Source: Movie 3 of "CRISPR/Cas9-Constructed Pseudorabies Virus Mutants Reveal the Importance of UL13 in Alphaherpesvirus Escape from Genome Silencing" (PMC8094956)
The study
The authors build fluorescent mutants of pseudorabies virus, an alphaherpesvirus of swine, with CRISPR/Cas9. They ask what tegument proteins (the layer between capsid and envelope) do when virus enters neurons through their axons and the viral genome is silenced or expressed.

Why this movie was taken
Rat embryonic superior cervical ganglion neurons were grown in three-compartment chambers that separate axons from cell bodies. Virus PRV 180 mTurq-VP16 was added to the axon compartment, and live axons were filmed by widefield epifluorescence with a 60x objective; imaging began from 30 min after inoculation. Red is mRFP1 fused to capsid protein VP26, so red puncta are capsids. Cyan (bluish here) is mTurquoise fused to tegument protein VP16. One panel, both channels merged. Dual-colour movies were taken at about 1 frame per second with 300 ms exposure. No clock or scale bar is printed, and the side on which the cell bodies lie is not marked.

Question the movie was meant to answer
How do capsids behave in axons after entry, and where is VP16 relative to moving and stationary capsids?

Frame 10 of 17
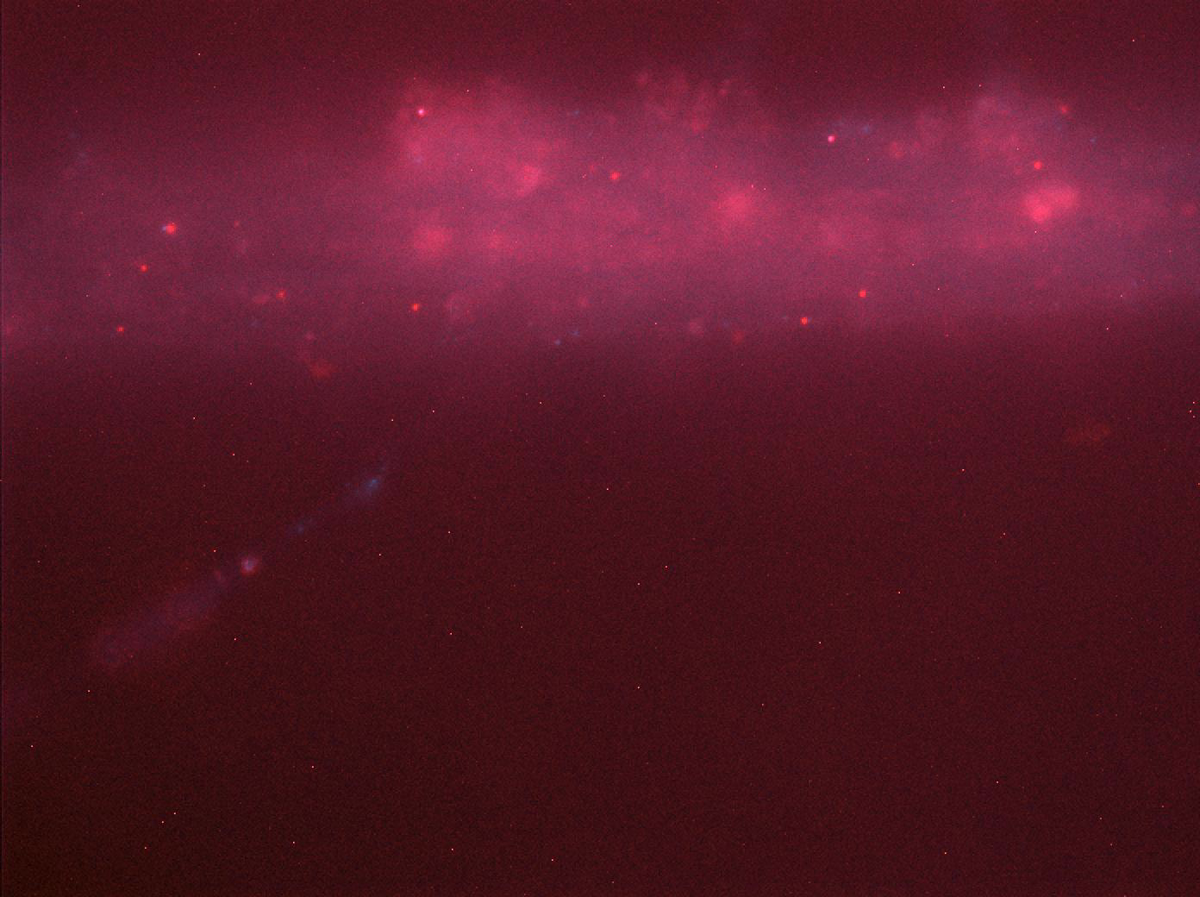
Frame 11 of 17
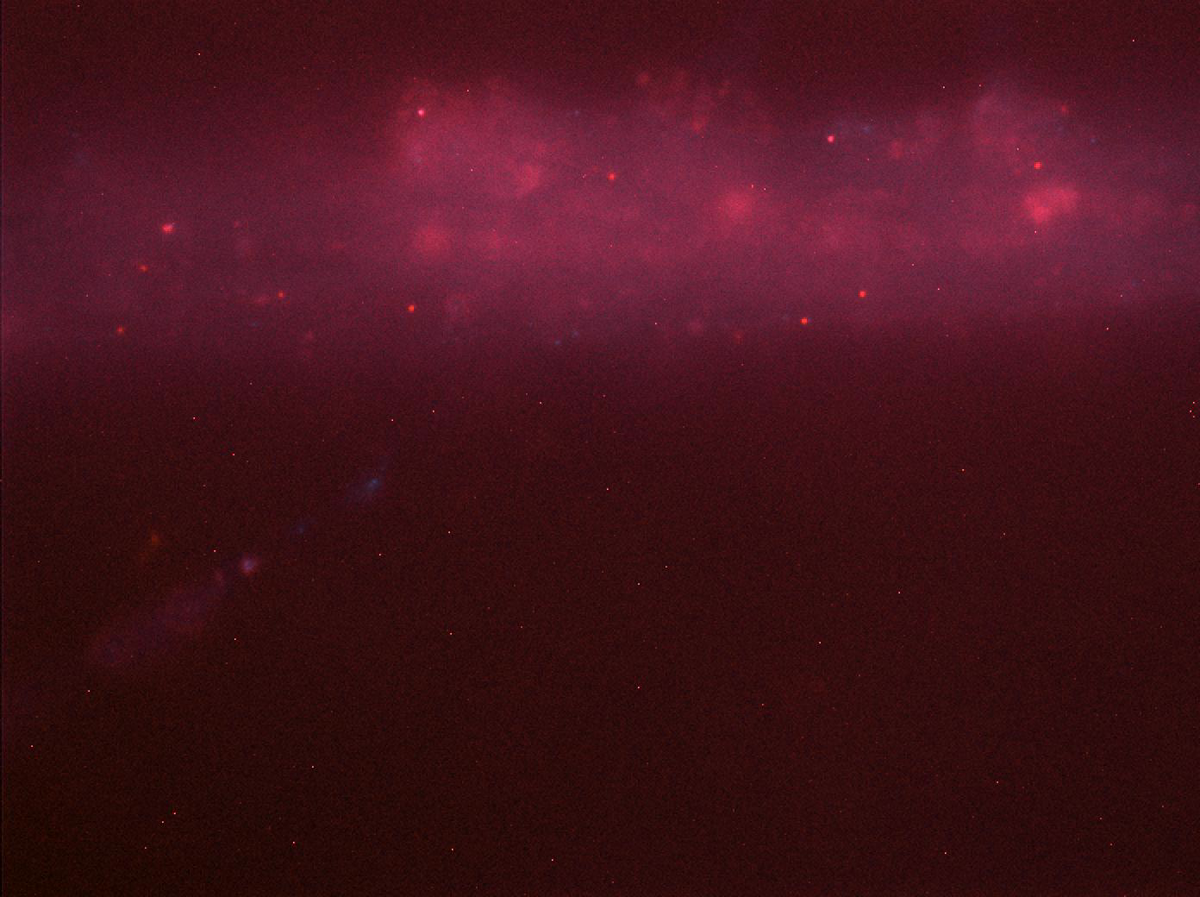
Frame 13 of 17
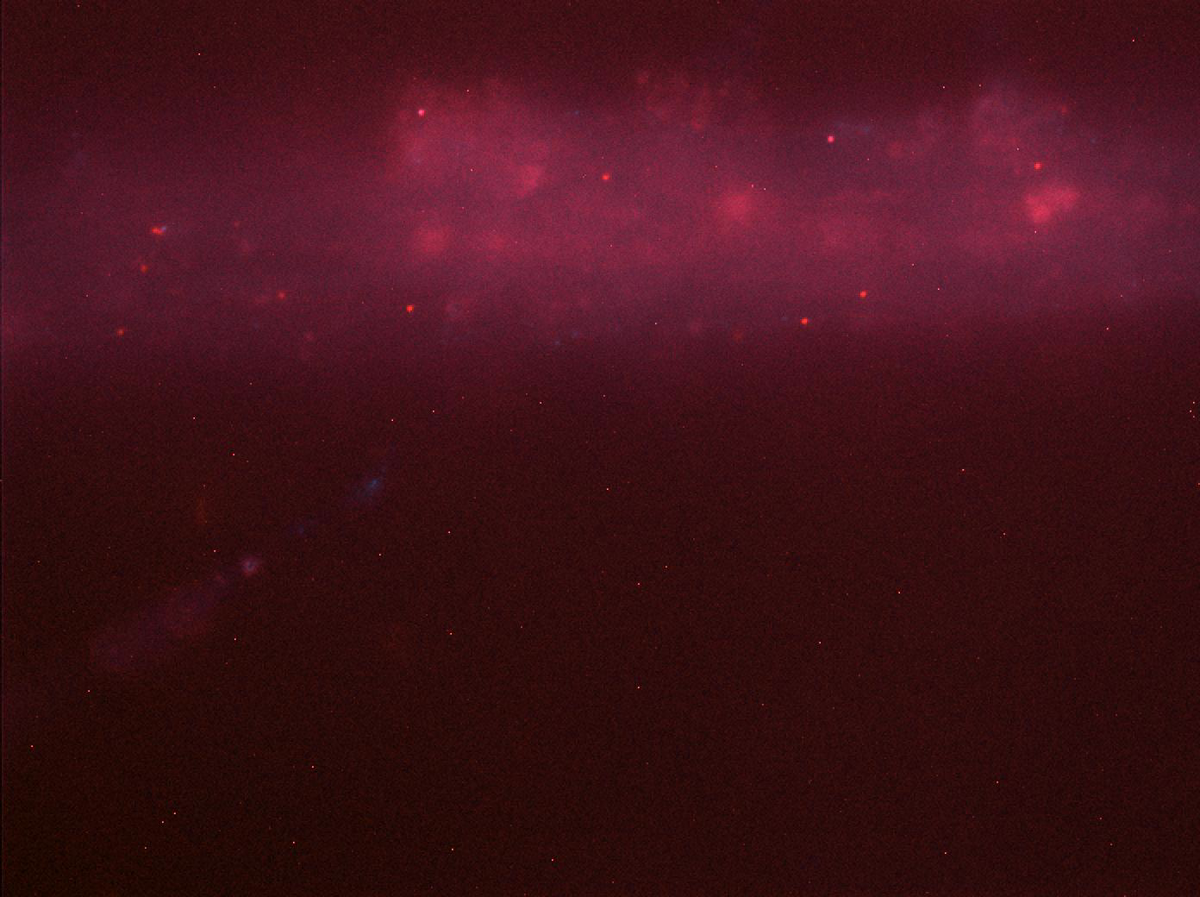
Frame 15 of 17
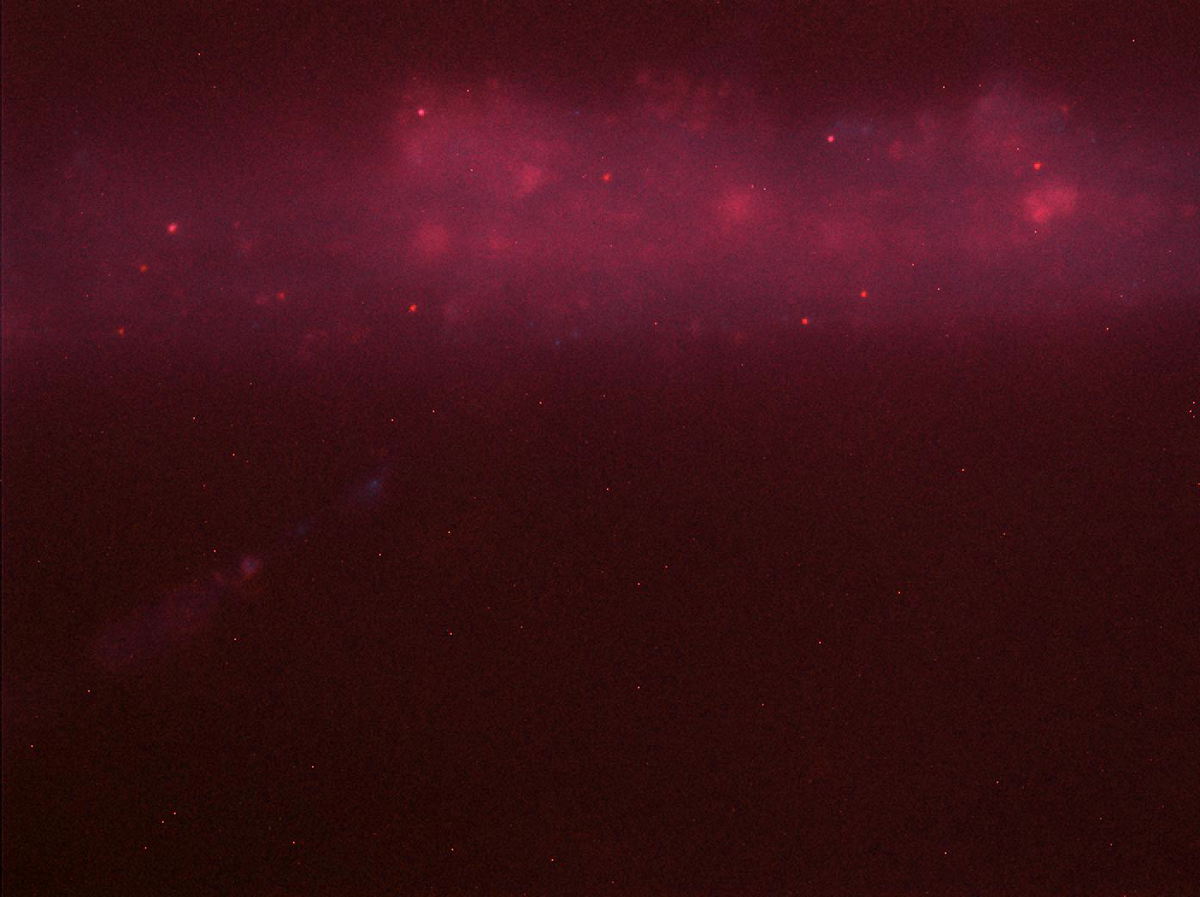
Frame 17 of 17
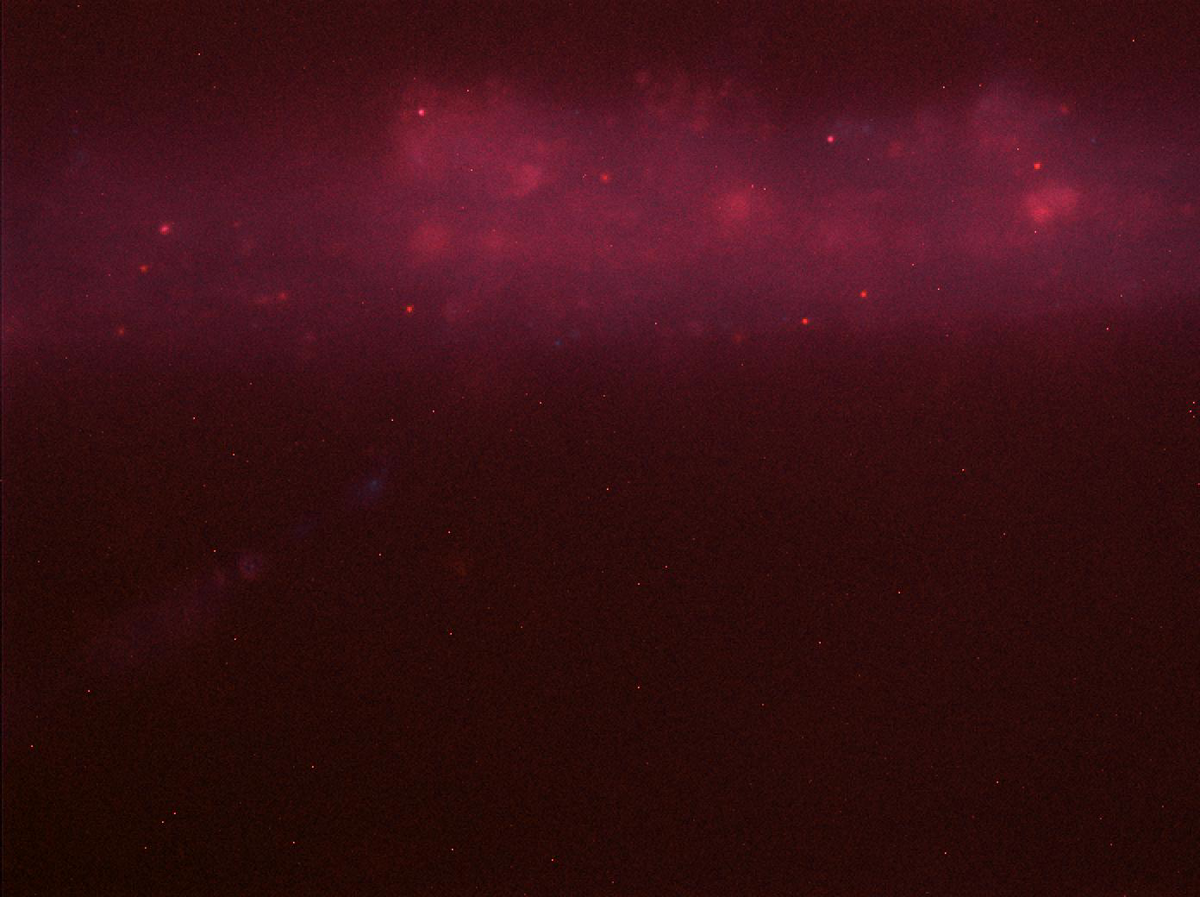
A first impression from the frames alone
VP16-bearing particle swings like a sawtooth: one fast step out, slower recovery. Seen: the particle steps out in one interval (frames 11-12), returns over the next three (to frame 15), steps out again (15-16), and has recovered about half by frame 17. It ends near its start. The fast steps go the way the running capsids go. Inference: this asymmetry suggests pull and recoil, for example a motor pulling an elastically held endosome or tethered virion and then slipping, rather than a balanced random jiggle. Two cycles at about 1 frame per second cannot establish a rhythm, and movement of its own axon could look the same.

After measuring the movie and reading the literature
Virus particle hops back and forth in axon
One virus particle that still carries the VP16 protein hops back and forth over about one and a half micrometres along an axon while its surroundings stay still, but its two fast-out, slow-back swings are no more than chance can produce and do not show a pull-and-recoil mechanism.

When an alphaherpesvirus enters an axon, capsids that run toward the cell body have mostly shed VP16, while particles that stay put mostly keep it: 4.34% of moving and 78.41% of stationary particles in the source paper. The particle examined here keeps both colours yet is not still. Of the three clearest two-colour particles in this movie, it is the only one that moves far (1 of 3).

The first reader's description is correct. In frames 11-17 its red centre steps 12.8 px left, returns over three intervals, steps 13.9 px left again and recovers 44% of that by the last frame. The cyan centre, fitted separately, does the same. By the scale bar of Fig 5A each fast step is about 1 um. The motion follows one line; a capsid 47 px away stays still, as do the image patches left, right and below, while the same registration recovers the particle's own motion. The patch above could not be read. Drift and channel offset are excluded. The fast steps point the way the clear running capsid goes.

Several measurements speak against treating the sawtooth as a mechanism. In frames 1-11 the same particle jitters over almost 12 px with equal outward and return steps. The sawtooth begins just after a brightness and focus change. Symmetric confined walks match the step skew about one time in five. A sawtooth rule fires in 7 of 72 tracks across the three movies, six of them near-static spots. One measurement speaks for it: if red was exposed before cyan, the doubled sampling is asymmetric at about p = 0.01; with the other order the asymmetry disappears, and the order is unknown. Among nine widely moving capsids only this one meets the rule.

The cause is untested: there is no fast filming, motor inhibition or membrane marker. The fast steps, at about 1 um per frame, need no recoil. Where axonal endosomes really are held by an elastic tether, the pull is the slow phase and the recoil the fast one, which would make the slow return the pull, the reverse of a dynein pull that slips. Bidirectional hopping, known as ping-pong motion for pUL37-mutant capsids, or a moving fine process under a bound virion, is simpler; both are inferred.

What was read of the paper does not mention the behaviour. What remains is one case: a particle that kept VP16 and hopped by a micrometre or more instead of standing still. Whether other such particles do so would need fast two-colour filming of many.

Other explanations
1. Elastic pull and slip/recoil (first reader), about 12%. For: the two largest half-interval steps are nearly twice the largest return (7.8 px), if red came first. Against: tethered axonal endosomes pull slowly to a stall and then jump back fast (PMC4674899). By that signature the fast retrograde step would be the recoil and the slow anterograde return the pull, the reverse of a dynein pull that slips. An anterograde pull with retrograde recoil is not excluded. 2 cycles in 1 particle.
2. Dynein runs fast retrograde, slower kinesin return, no elastic element, about 13%. Fits the speeds; same two events.
3. Movement of a filopodium, thin axon or surface under a bound virion, about 15%. Three surrounding patches do not move, but one fine process could move alone, and the patch above was unreadable.
4. Two objects, one red and one cyan, about 5%. The colours separate by 4-8 px in frames 3, 5, 7-10 and 13 with changing sign, but by 0.7 px or less in frames 12, 14, 15 and 17; sequential exposure of one moving object explains this better.
5. Stage drift, channel misalignment or repeated frames: excluded. A bright fixed dual spot agrees within about 0.6 px between colours, global shifts are under 1 px, no frame pair is identical. The focus change altered spot width but cannot move one particle 13 px and back.

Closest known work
Nearest opened: PMC5749899 (passages): capsids of PRV/HSV-1 pUL37 R2 mutants 'ping-pong' in axons with near-zero net displacement, filmed at 10 fps. Same: capsid, axon, back-and-forth. Left as new: a single VP16-retaining particle of a virus not mutated in pUL37 doing it.
PMC4674899 (passages opened): tethered axonal endosomes stall gradually and jump back fast, mostly within <2 um. Same scale and line-like motion; differs in cargo, light-induced tethering and fast phase being recoil.
PMC6950448 (passages opened): review of bidirectional stop-and-go capsid motion with UL36 and UL37 mutants; states that HSV-1 enters neurons by fusion at the axonal plasma membrane, which weakens the endosome reading.
PMC10662051 (abstract only): vesicles with dynein and kinesin-3 reverse without regulators.
Smith et al. 2004 and 2001 on bidirectional herpesvirus transport were seen only as references; a search for the 2004 paper did not return it.

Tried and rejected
Drift, channel offset, duplicated frames and bundle movement (a check failed on a function argument and was redone as 33). Cyan as a second time sample: exposure order undecided (random within-frame order did as well as red-first in 28% of draws). Other particles: the first list was truncated, so all were re-run with a count: rule met in 3 of 14 tracks here, 2 of 11 in Movie 1, 2 of 47 in Movie 2. The track counts include some camera hot pixels and depend on detection threshold. The step null assumes Gaussian symmetric motion, and the window and skew test were chosen after seeing the data.

